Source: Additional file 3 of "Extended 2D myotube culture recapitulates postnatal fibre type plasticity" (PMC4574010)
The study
The authors isolate muscle satellite cells (myoblasts) from the longissimus dorsi muscle of 4 to 6 week old pigs, grow them on a flat surface coated with Maxgel and rat collagen, and switch them to differentiation medium so that they fuse into multinucleated myotubes. They test how coating and medium affect the formation, upkeep and fibre type of the myotubes. DM1 contains Ultroser G, a serum replacement; DM2 contains 2% horse serum.

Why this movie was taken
It is one of five movies of living cultures at different days and in different media. This one shows longissimus dorsi myotubes at day 9 of differentiation in DM2. The cultures have no nerve supply. It is a single panel of transmitted light with no fluorescent marker or stain described. The printed clock runs from 00:00:11 to 00:00:25, probably hours:minutes:seconds, so about 14 s over 156 frames. No scale bar is visible and no scale is stated.

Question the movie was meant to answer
How do living myotubes at this stage and in this medium behave over a few seconds?

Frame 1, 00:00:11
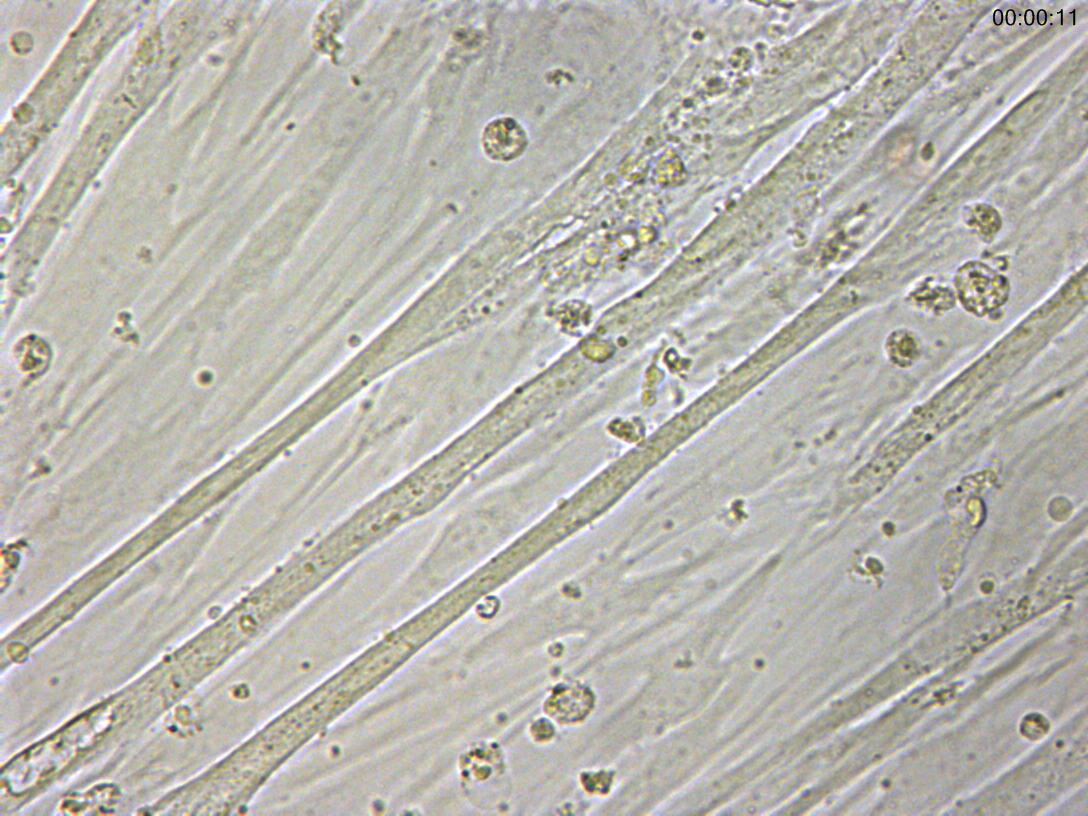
These pig myotubes are syncytia: satellite-cell myoblasts withdrew from the cell cycle, aligned and fused once serum was lowered, and have now had nine days to build contractile apparatus. Several long myotubes run nearly parallel above a layer of thin, spindle-shaped mononucleated cells, probably unfused myoblasts and fibroblasts, which share the same axis. Some myotubes are smooth, evenly narrow cables with sharp edges, as expected of tubes holding tension between their attachments. Others look less healthy: one has a blunt, granular end, another contains a stretch of large vacuoles, and a vesicle-filled mass lies where two tubes converge. Rounded, granular cells scattered among them are probably dying or detached, so maintenance and loss seem to coexist here.

In mature muscle, depolarization makes the sarcoplasmic reticulum release calcium, which frees actin for myosin, and the fibre shortens until calcium is pumped back. With no nerve here, any twitch would have to start within the culture; cultured myotubes elsewhere can fire spontaneously. Seconds of filming can test whether that coupling works. A single frame cannot show contraction, and sarcomere striations are not resolved in it, so the myotubes are morphologically differentiated but their function is still unknown.

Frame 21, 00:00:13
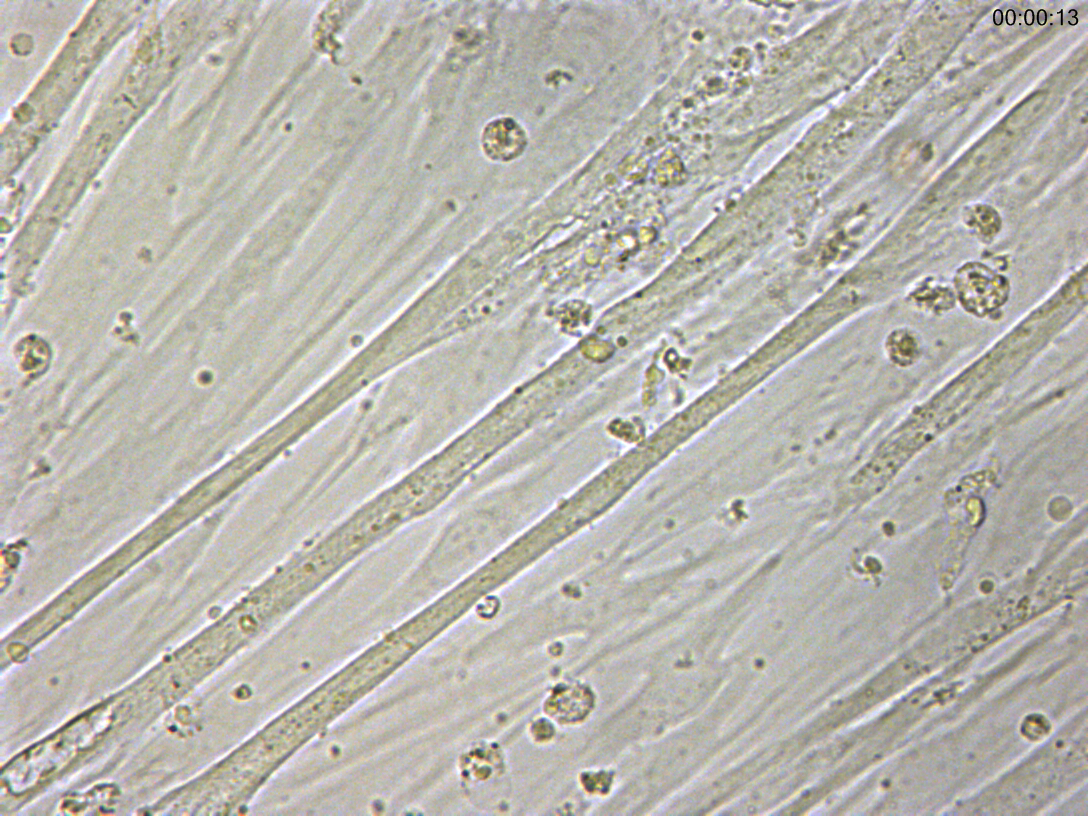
The myotubes are already contracting. The long, smooth tube between the vacuolated one and the blunt-ended one twitches twice in these two seconds, about 1 s apart. Each time it jerks along its axis toward its broad, splayed end within a frame or two, carrying the granular clump and the small vesicle lying against it, and is back at rest about 0.3 s after it started. Such speed fits actomyosin switched on by a calcium release, and with no nerve the trigger must arise within the culture. Neither calcium nor voltage is measured.

A second system also beats twice, moving only about a quarter as far: the vacuolated tube and the narrow tube that leads into the vesicle-filled mass. The vacuoles are drawn inward while the tube's mid-stretch moves toward them, so the portion between them shortens. Vacuolation has therefore not abolished contraction there.

Both systems fire within about 0.1 s of each other on both occasions, so a shared trigger is possible, although two coincidences prove little. The blunt-ended tube and the free rounded cells stay still, which rules out stage drift.

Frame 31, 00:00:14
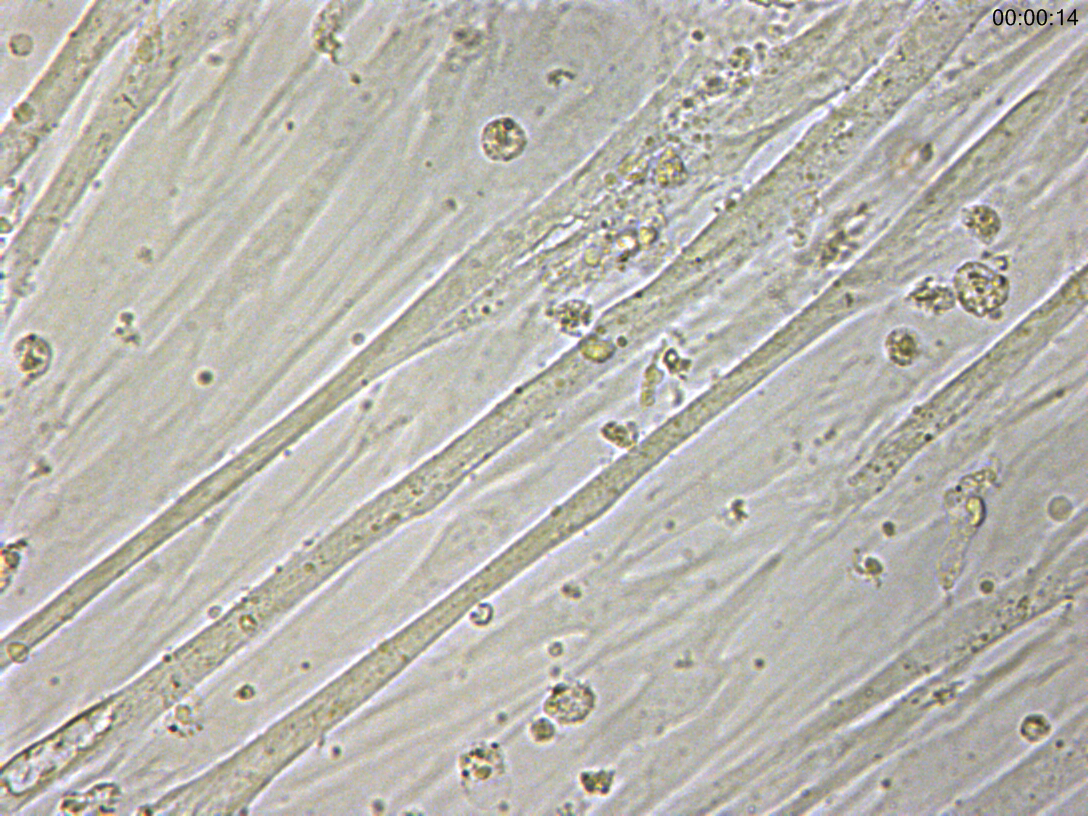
The smooth myotube twitches a third time, about 1.5 s after its second. It lies relaxed for most of this interval, then jerks along its own axis toward its broad, splayed end within a single frame, less than 0.1 s. The granular clump and the small vesicle lying against it move the same way, while nearby rounded cells stay put. Granules close to the base of the splayed end hardly move and those farther up the tube move most, so the splayed end itself probably shortens against a firm anchor and draws the rest along.

The vacuolated tube and the tube leading into the vesicle-filled mass beat on their own about half a second earlier, about 1 s after their previous beat. The smooth tube does not move then, and they do not move now. The two systems therefore fire independently here, and their earlier coincidences were probably chance. The intervals of about 1 s and 1.5 s in the smooth tube suggest a trigger that repeats but is not strictly timed, such as a membrane potential drifting back to threshold.

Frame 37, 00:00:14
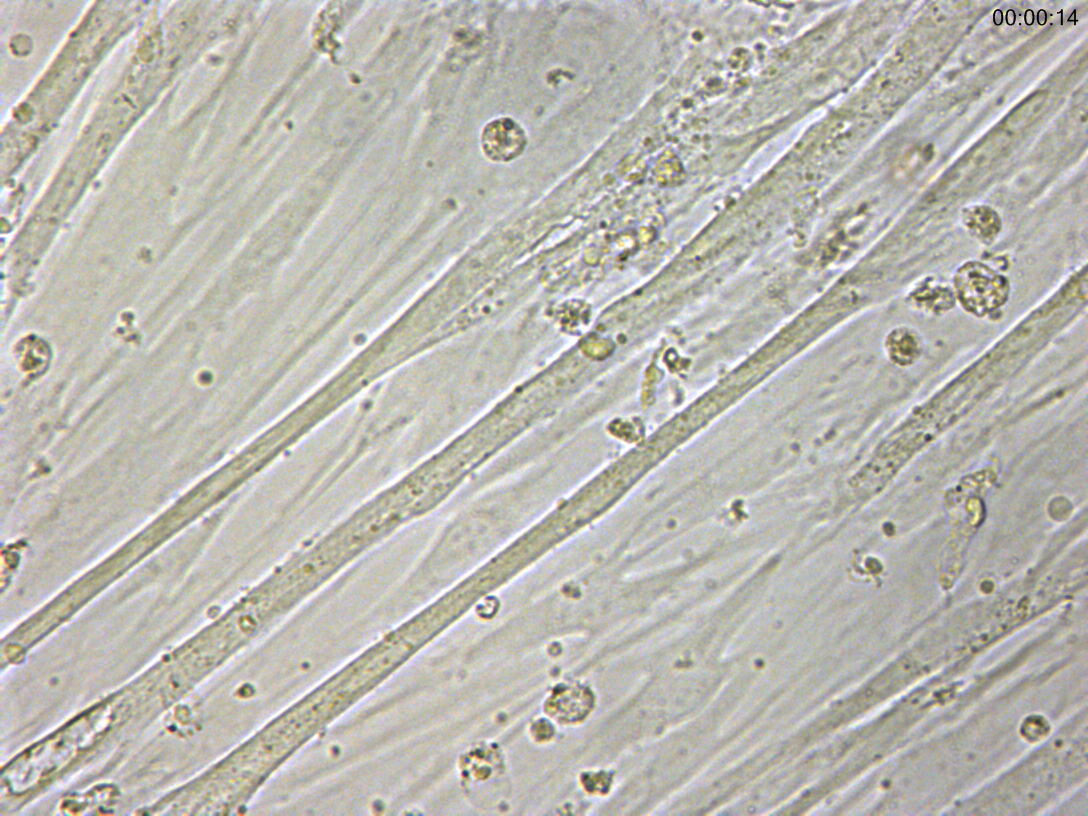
The smooth myotube now relaxes, so this event, like the two before, was a brief twitch rather than a sustained contraction. The tube slides back along its axis, away from its broad, splayed end, and carries the granular clump and the small vesicle with it. The return is nearly complete within about 0.2 to 0.3 s, and the tube then stays still.

In mature muscle, relaxation follows when SERCA pumps return calcium to the sarcoplasmic reticulum and thin filaments switch off. The same process probably acts here. The half of the tube far from the splayed end was slightly stretched during the twitch, because its displacement faded with distance, so titin and the elastic stretched tube and its attachments could supply the recoil. The prompt stop without overshoot fits that.

As the interval ends, the vacuolated tube and the tube leading into the vesicle-filled mass beat again, about 1 s after their last beat. The smooth tube does not join them, so excitation is probably not passing between the two systems.

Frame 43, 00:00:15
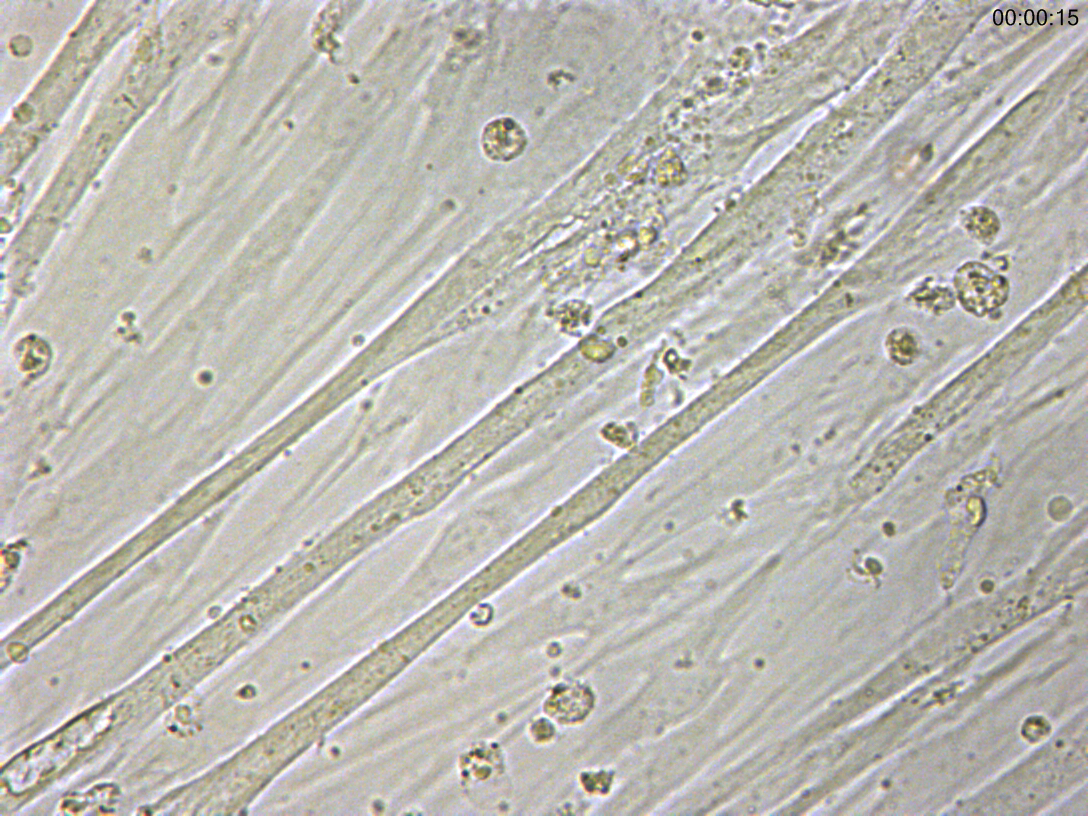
The smooth myotube fires its fourth twitch, a little over a second after its third. After resting for most of that time, it jerks along its axis toward its broad, splayed end within a single frame, less than 0.1 s. The granular clump and small vesicle against it move with it again, while the blunt-ended tube and the free rounded cells stay in place.

Earlier in this interval the vacuolated tube and the tube leading into the vesicle-filled mass finish the beat they had just begun, relaxing within about 0.3 s. They are at rest when the smooth tube fires.

Calcium handling and membrane excitability in the smooth tube had evidently recovered enough to support a response of the same size. Without a nerve, the likely driver is an unstable resting membrane potential that drifts back to threshold, or spontaneous calcium release; the film cannot separate these. The repeated direction suggests that the same portion, at the splayed end, shortens each time. Relaxation from this twitch has not yet been seen.

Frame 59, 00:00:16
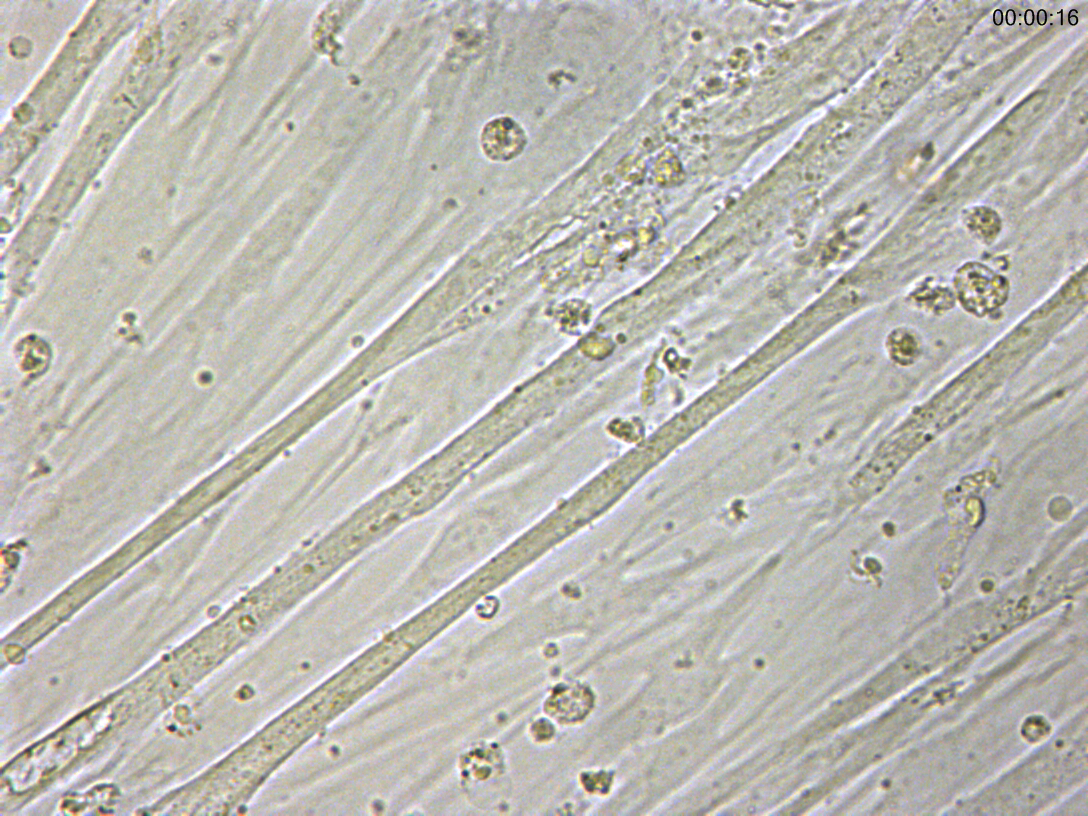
The smooth myotube completes its fourth twitch and then fires a fifth, again a little over a second later. It slides back from the splayed end within about 0.3 s, rests, jerks toward that end again, and has recoiled by the current frame. The vacuolated tube and the tube leading into the vesicle-filled mass beat twice on their own schedule, once between these twitches and once at the end of the interval, while the blunt-ended tube stays still.

The pair keeps close to one beat per second, whereas intervals in the smooth tube have ranged from about 1 to 1.5 s. Each system therefore probably has its own pacemaker-like process, in which the membrane potential or calcium store recovers after each twitch and drifts back to threshold.

The clump and the vesicle travel nearly the same distance. The stretch between them is therefore mostly carried along, and the active portion lies nearer the splayed end. The similar excursions show no sign of fatigue or summation, as expected if calcium is largely cleared between beats.

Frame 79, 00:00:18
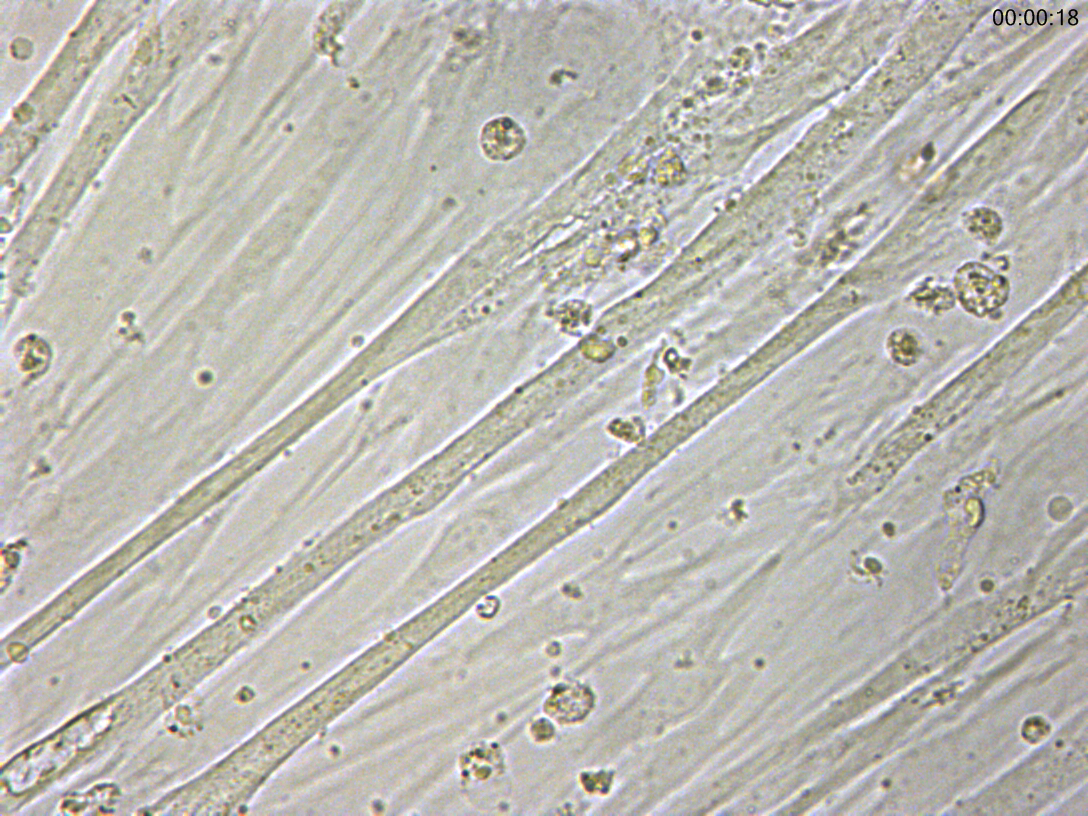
The smooth myotube fires its sixth twitch in the middle of this interval, about 1.4 s after its fifth. The granular clump and small vesicle jerk toward the splayed end and are back within about 0.3 s, then the tube rests at its relaxed length for the remainder. The spacing between its twitches still varies, which fits a trigger that reaches threshold after a variable delay better than a strict clock. The excursion is as large as before, so neither the contractile machinery nor the calcium store appears to be running down.

The vacuolated tube and the tube leading into the vesicle-filled mass complete one beat at the start and fire another about 1 s later, keeping their steadier rhythm. That second beat coincides with the sixth twitch to within about 0.1 s. Several earlier beats of the two systems fell well apart, so this alignment is probably the chance crossing of two different rhythms rather than transmission. The blunt-ended tube stays still.

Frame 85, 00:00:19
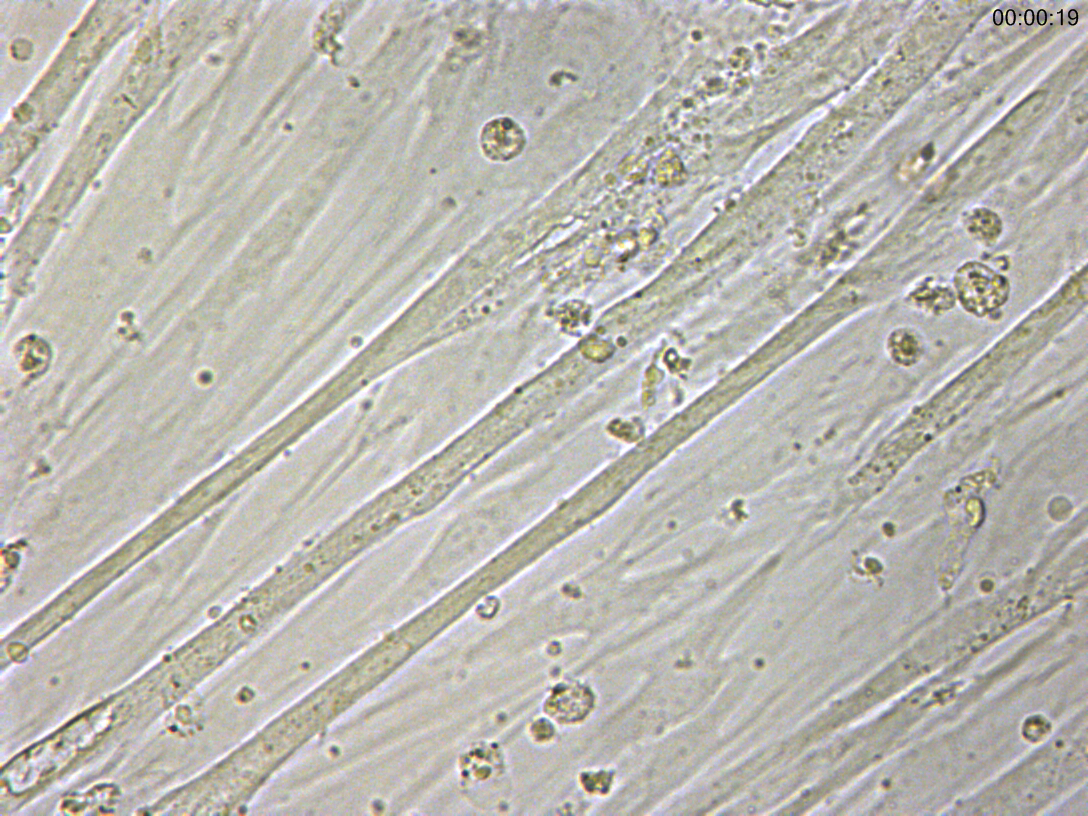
The smooth myotube stays relaxed through this interval, now about 1.4 s after its sixth twitch. The granular clump and small vesicle against it show no slow creep that would suggest rising tension. A gap of this length is within the spacing it has already shown, so its membrane or calcium store is probably still approaching threshold.

The vacuolated tube and the tube leading into the vesicle-filled mass beat once, about 1 s after their previous beat. The vacuoles are drawn inward, the far end of the narrow tube moves away from the mass, and both are back at rest within about 0.3 s. These sites move in opposite directions but start together, so a single pull from one place does not explain them; they more likely share one excitation. The smooth tube does not respond, which again suggests that excitation is not crossing to it. The blunt-ended tube remains still.

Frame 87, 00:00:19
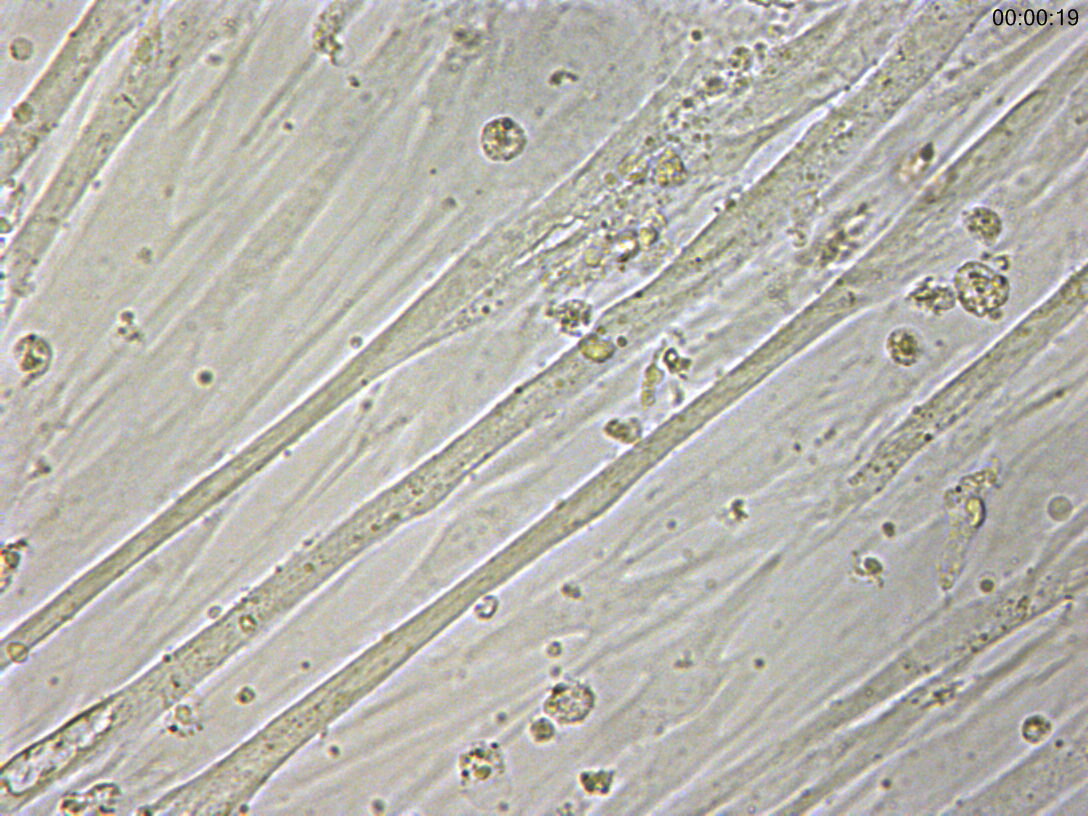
The smooth myotube fires its seventh twitch, about 1.5 s after its sixth, which matches the longest gap seen so far. The tube jerks along its axis toward the broad, splayed end within one frame, under 0.1 s, and by the next frame has nearly recoiled. The granular clump and small vesicle ride with it and finish just short of their resting positions, so relaxation is almost complete. The vacuolated tube and the tube leading into the vesicle-filled mass, which beat a fraction of a second earlier, are now at rest and do not follow.

Variable gaps followed by equally brief twitches fit irregular spontaneous firing: the membrane or calcium store takes a variable time to reach threshold, while release and reuptake stay fast once triggered. A small spur on the tube's edge, close to the splayed end, shifts the same way, while the base of that end stays nearly fixed. That supports active shortening within the splayed end itself.

